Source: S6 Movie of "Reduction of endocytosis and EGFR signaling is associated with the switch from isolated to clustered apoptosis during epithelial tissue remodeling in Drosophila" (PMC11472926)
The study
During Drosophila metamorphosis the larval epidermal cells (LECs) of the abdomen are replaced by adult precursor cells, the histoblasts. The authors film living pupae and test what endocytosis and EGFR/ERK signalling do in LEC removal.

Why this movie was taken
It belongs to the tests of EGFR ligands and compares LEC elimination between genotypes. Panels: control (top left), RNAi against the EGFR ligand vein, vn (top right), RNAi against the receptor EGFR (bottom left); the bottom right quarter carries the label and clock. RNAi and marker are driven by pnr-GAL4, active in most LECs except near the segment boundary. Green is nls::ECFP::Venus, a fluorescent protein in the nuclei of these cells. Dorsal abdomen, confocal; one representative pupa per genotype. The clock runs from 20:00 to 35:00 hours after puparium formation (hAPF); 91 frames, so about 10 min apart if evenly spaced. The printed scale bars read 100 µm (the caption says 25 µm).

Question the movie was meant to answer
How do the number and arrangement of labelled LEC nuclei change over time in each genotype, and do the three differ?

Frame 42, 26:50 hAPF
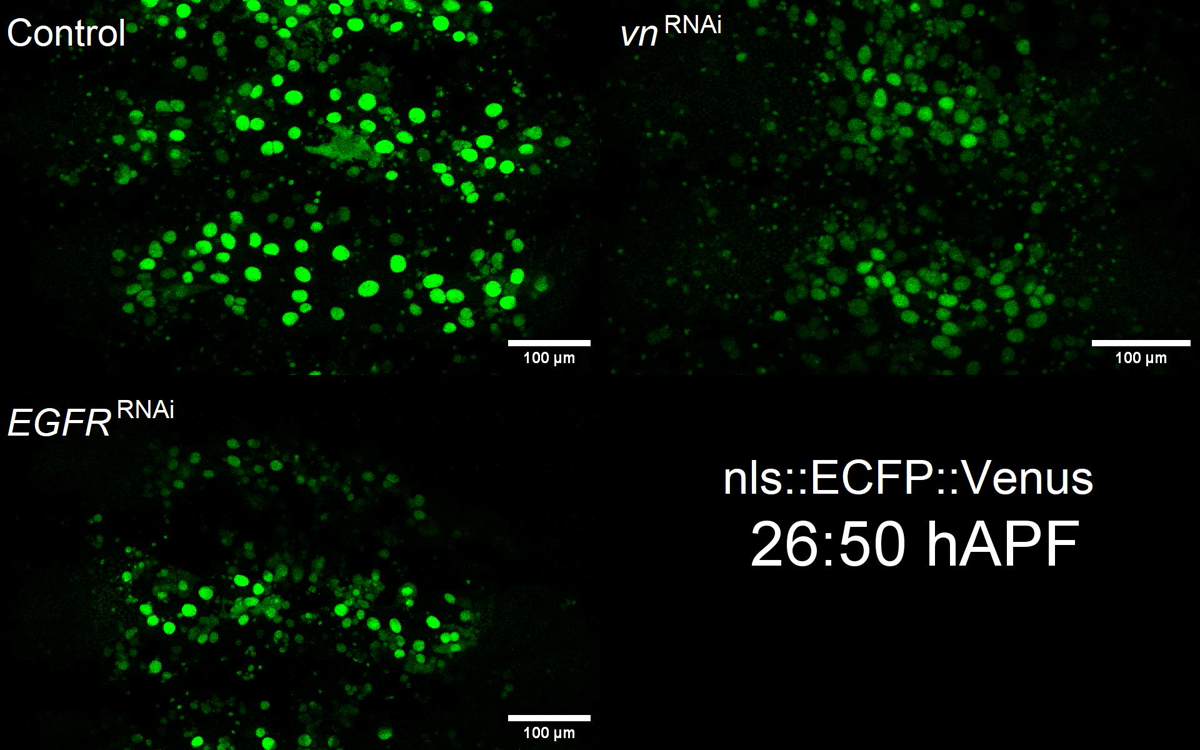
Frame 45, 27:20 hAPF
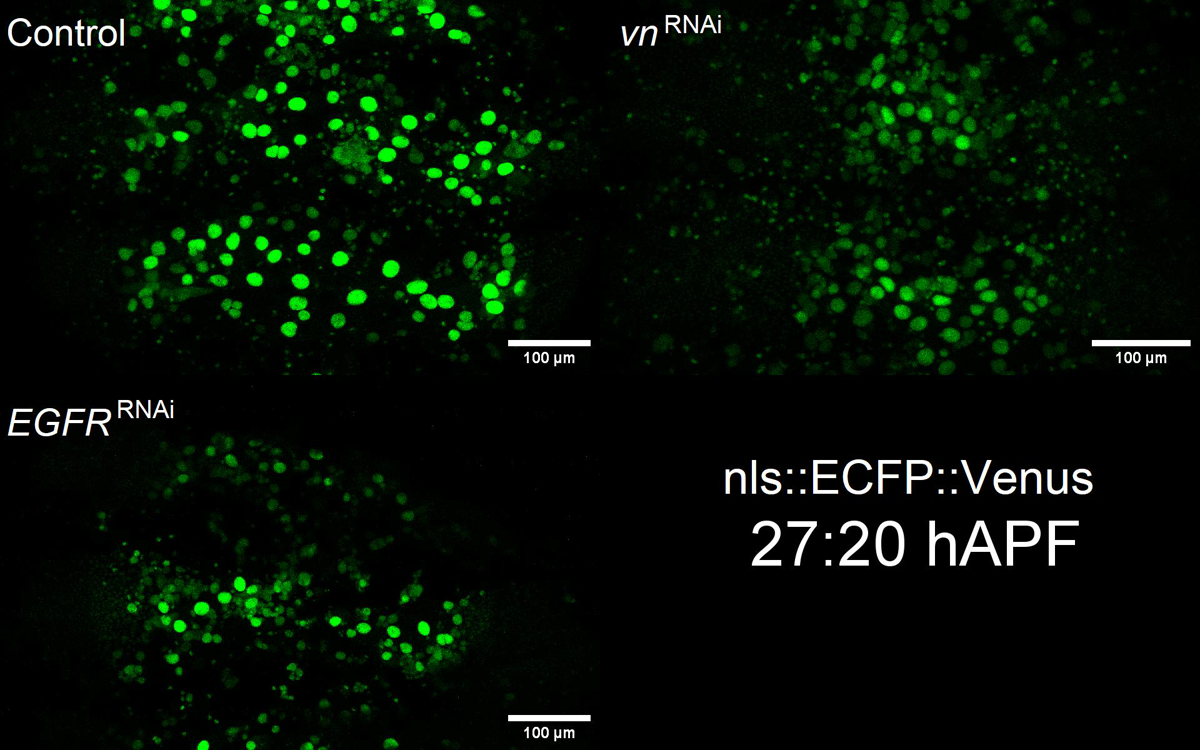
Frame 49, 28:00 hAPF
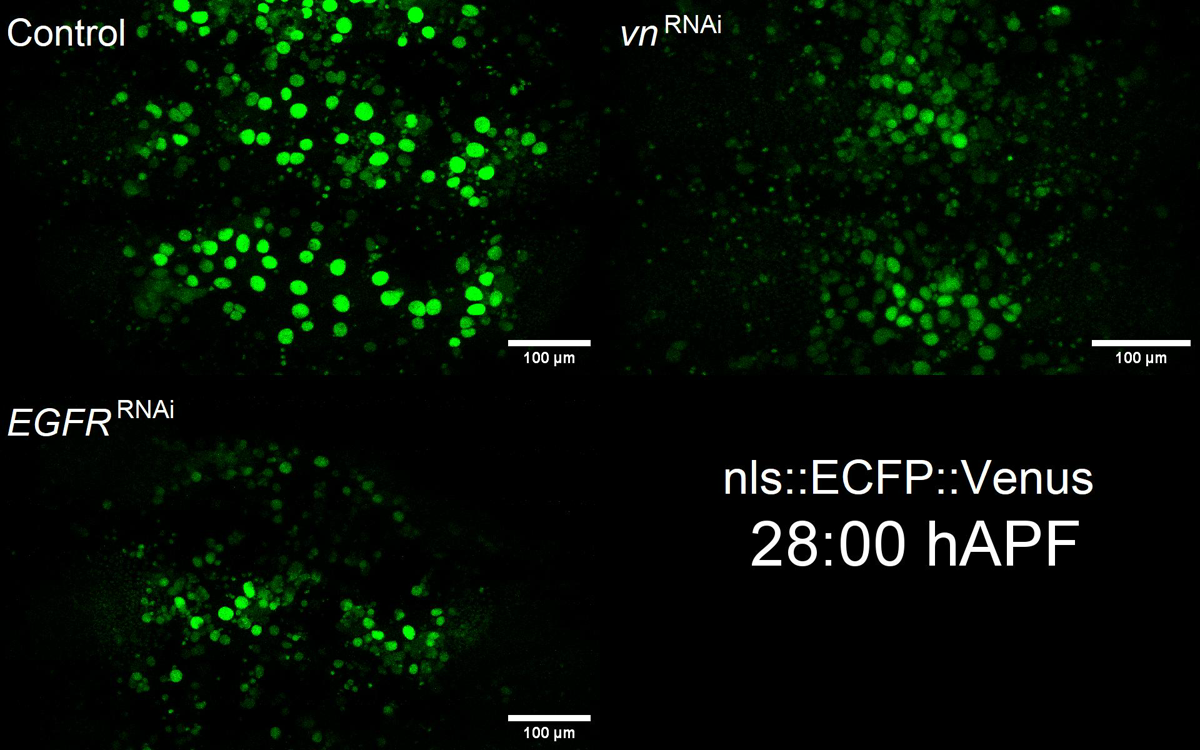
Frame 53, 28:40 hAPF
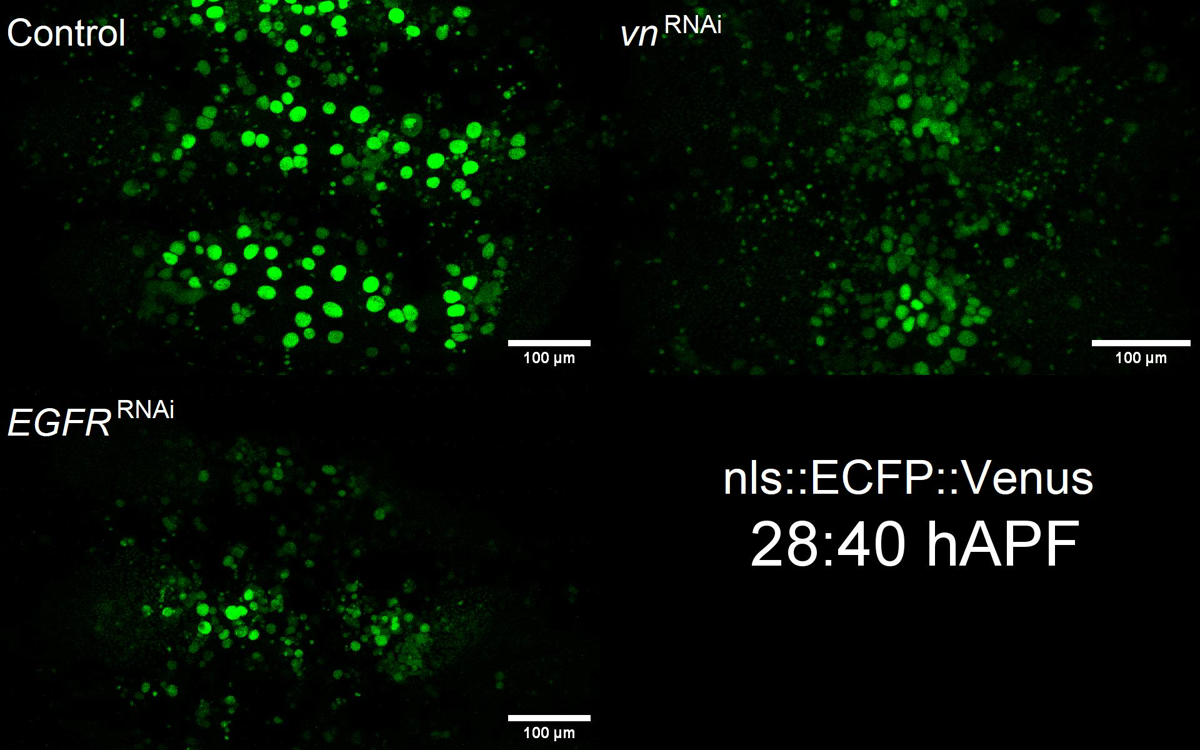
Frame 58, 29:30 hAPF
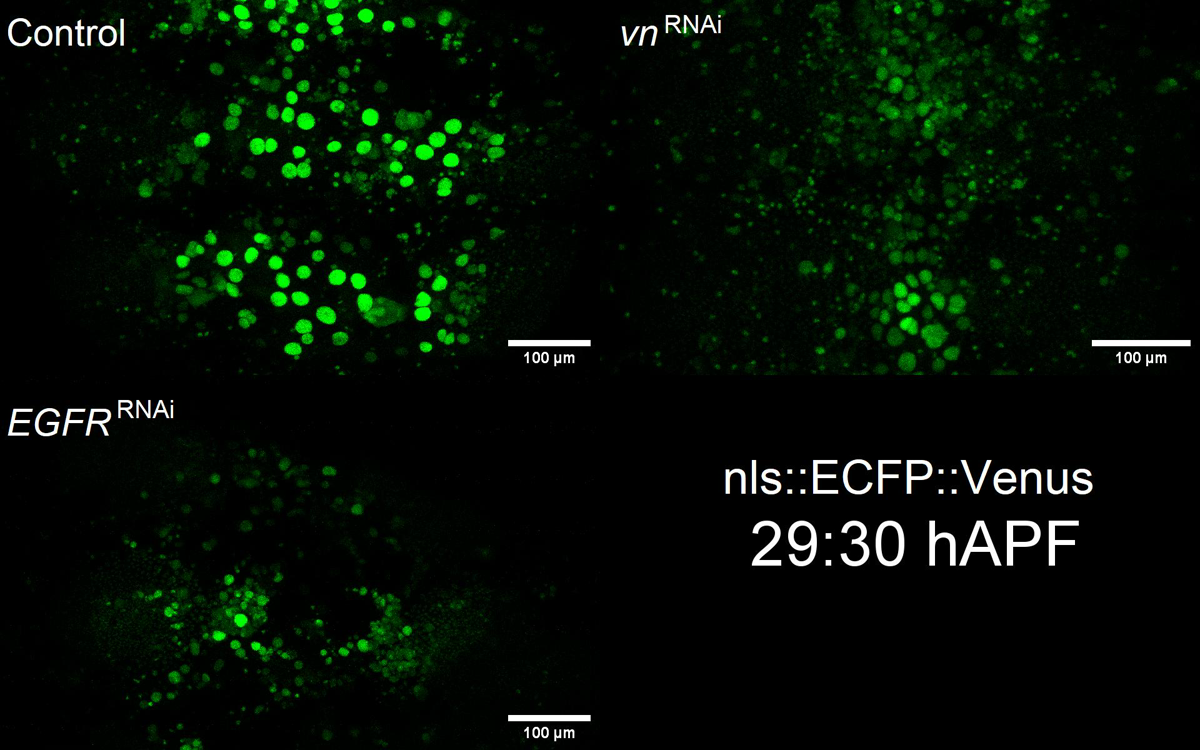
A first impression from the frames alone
EGFR-depleted LECs leave a midline gap that survivors do not refill. Frames: after the 26:30-26:50 deaths the band splits in two, the nucleus-free midline persists and widens, and the small-nucleus sheets cross it only from about 32:20. In the control, nuclei move across a local loss within an hour. Inference: the epithelium must be sealed by something unseen (stretched unlabelled LECs, cells with lost reporter, or an actual breach). EGFR may be needed not only for survival but for neighbours to close over a dying cell.

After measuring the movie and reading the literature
Nucleus-free midline gap when larval cells lack EGFR
In one fly pupa lacking EGFR in its larval skin cells, the middle of one segment holds almost no labelled nuclei for about three to four hours before the adult cells arrive, but the gap is no wider than so few remaining nuclei would leave by chance, and nothing shows that closure has failed.

What is missing comes first: no outline marker, leak test or death block exists for this gap, and there is one pupa per genotype. Nothing here can say what covers it.

During metamorphosis the large larval epidermal cells (LECs) die while sheets of small histoblasts close in from both sides. The first reader saw the EGFR RNAi middle band split at the midline and inferred that EGFR lets neighbours close over dying cells.

The gap is visible, in one band of one pupa. A kymograph shows one dark lens opening near frame 50 and closed by frames 73-76; the clean gap lasts about 28:00-31:40. Neighbours are in focus. Specks and a few rounded nuclei lie inside.

It is not wider than chance. For the tracked bright nuclei, random positions gave as wide a gap often at 13 of 13 time points; the lowest p during the lens is 0.19, at 14 nuclei and 90 µm. The test is weak at such counts. The upper EGFR band also has a 115-135 µm chance-level stretch near the midline at frames 37-43, without a visible lens because faint nuclei fill it.

The control comparison is wrong as written: a control hole persists about three hours, frames 44-62. It is only partial, though, and the control never shows the full-width split. Survivors do move in: over frames 43-58 both EGFR rims converge (11 and 10 tracks). Against me, the left rim later stalls at +3.1±3.5 µm/h. Histoblast fronts are not slower than control and meet near frame 84.

Two parts of my first account fell. Death does not run midline-first (45 nuclei, rho 0.15, p=0.31). Clustered death is not shown to cause this gap: in the paper EGFR RNAi clusters are near zero six hours after onset (Fig 6E). What stays is plain thinning, with LECs lost before the sheets arrive.

One contrast remains. At 14-18 nuclei the EGFR band spans 272 µm, vn RNAi 79 and control 83. vn RNAi fronts were already closer at frame 36, so staging may explain part of this. I give a real compaction defect 0.08.

The paper bears on the mechanism: S5C shows one EGFR RNAi cluster whose neighbours meet, the discussion reports no visible sealing defect, and the reply no rupture. That is not this late midline gap. In wild type, LECs never lose contact (PMC3314956).

So: gap seen, partly as described; failed closure unsupported; cover and cause untested. Outlines filmed at the midline at 27-32 h in several EGFR RNAi and vn RNAi pupae would decide.

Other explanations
1) EGFR needed in survivors to converge or close over a dying neighbour. Missing tests first: outlines at this gap, p35 block, replicates. FOR: at 14-18 nuclei the 10-90% span is 272 µm (EGFR, frame 55), 79 (vn, frame 55), 83 (control, frame 79); left rim stalls in frames 52-72; control has no full-width split. AGAINST: both rims converge in frames 43-58; fronts not slower than control; S5C closes in EGFR RNAi; gap within chance. 0.1. 2) Breach. FOR: EGFR loss breaks embryonic epithelia. AGAINST: no recoil, sheets close, S5C sealed, authors report no rupture; not tested here. 0.03. 3) Living LECs with lost or faint reporter. FOR: label fades, faint nuclei in both bands, compression hides weak signal. AGAINST: nearby nuclei stay bright, diffuse patches look like nuclear breakdown (by eye). 0.09 as main cause; a part contribution is plausible. 4) Focus or display artefact: neighbours in focus, specks visible inside. 0.03.

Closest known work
PMC11472926 (source, opened by passage): nearest; same tissue and genotype, early EGFR RNAi death and sealed outlines. Left as new: only the transient midline stretch without labelled nuclei at about 28:00-31:40, in one pupa. PMC10108703 (opened by passage): EGFR protects embryonic epithelia and wound repair; cites Valon et al. 2021 for ERK pulses sealing extrusion sites in the notum; different tissue. Valon 2021 not found, known only through citing papers. PMC3314956 (opened by passage): wild-type LECs never lose contact and migrate to the midline even with death blocked; no EGFR loss. PMC2672598 and PMC13615693 not opened, abstract openings only (EGFR in histoblast growth; Hippo and premature LEC removal).

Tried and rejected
Midline-first death: not supported (EGFR middle band 45 nuclei, rho 0.15, p=0.31; upper band 13, rho 0.43, p=0.15). Gap wider than chance: 0 of 13 time points. Whole-band empty circle swamped by zones between bands; restricted version often sat on the box edge, so not used for EGFR and only with a caveat for control. First tracker run failed from a coordinate bug, rerun. Absolute darkness rejected because of compression. Tracks in EGFR RNAi are noisy (debris); a track end is not proof of death; the vn panel's scale differs (98 px per 100 µm).

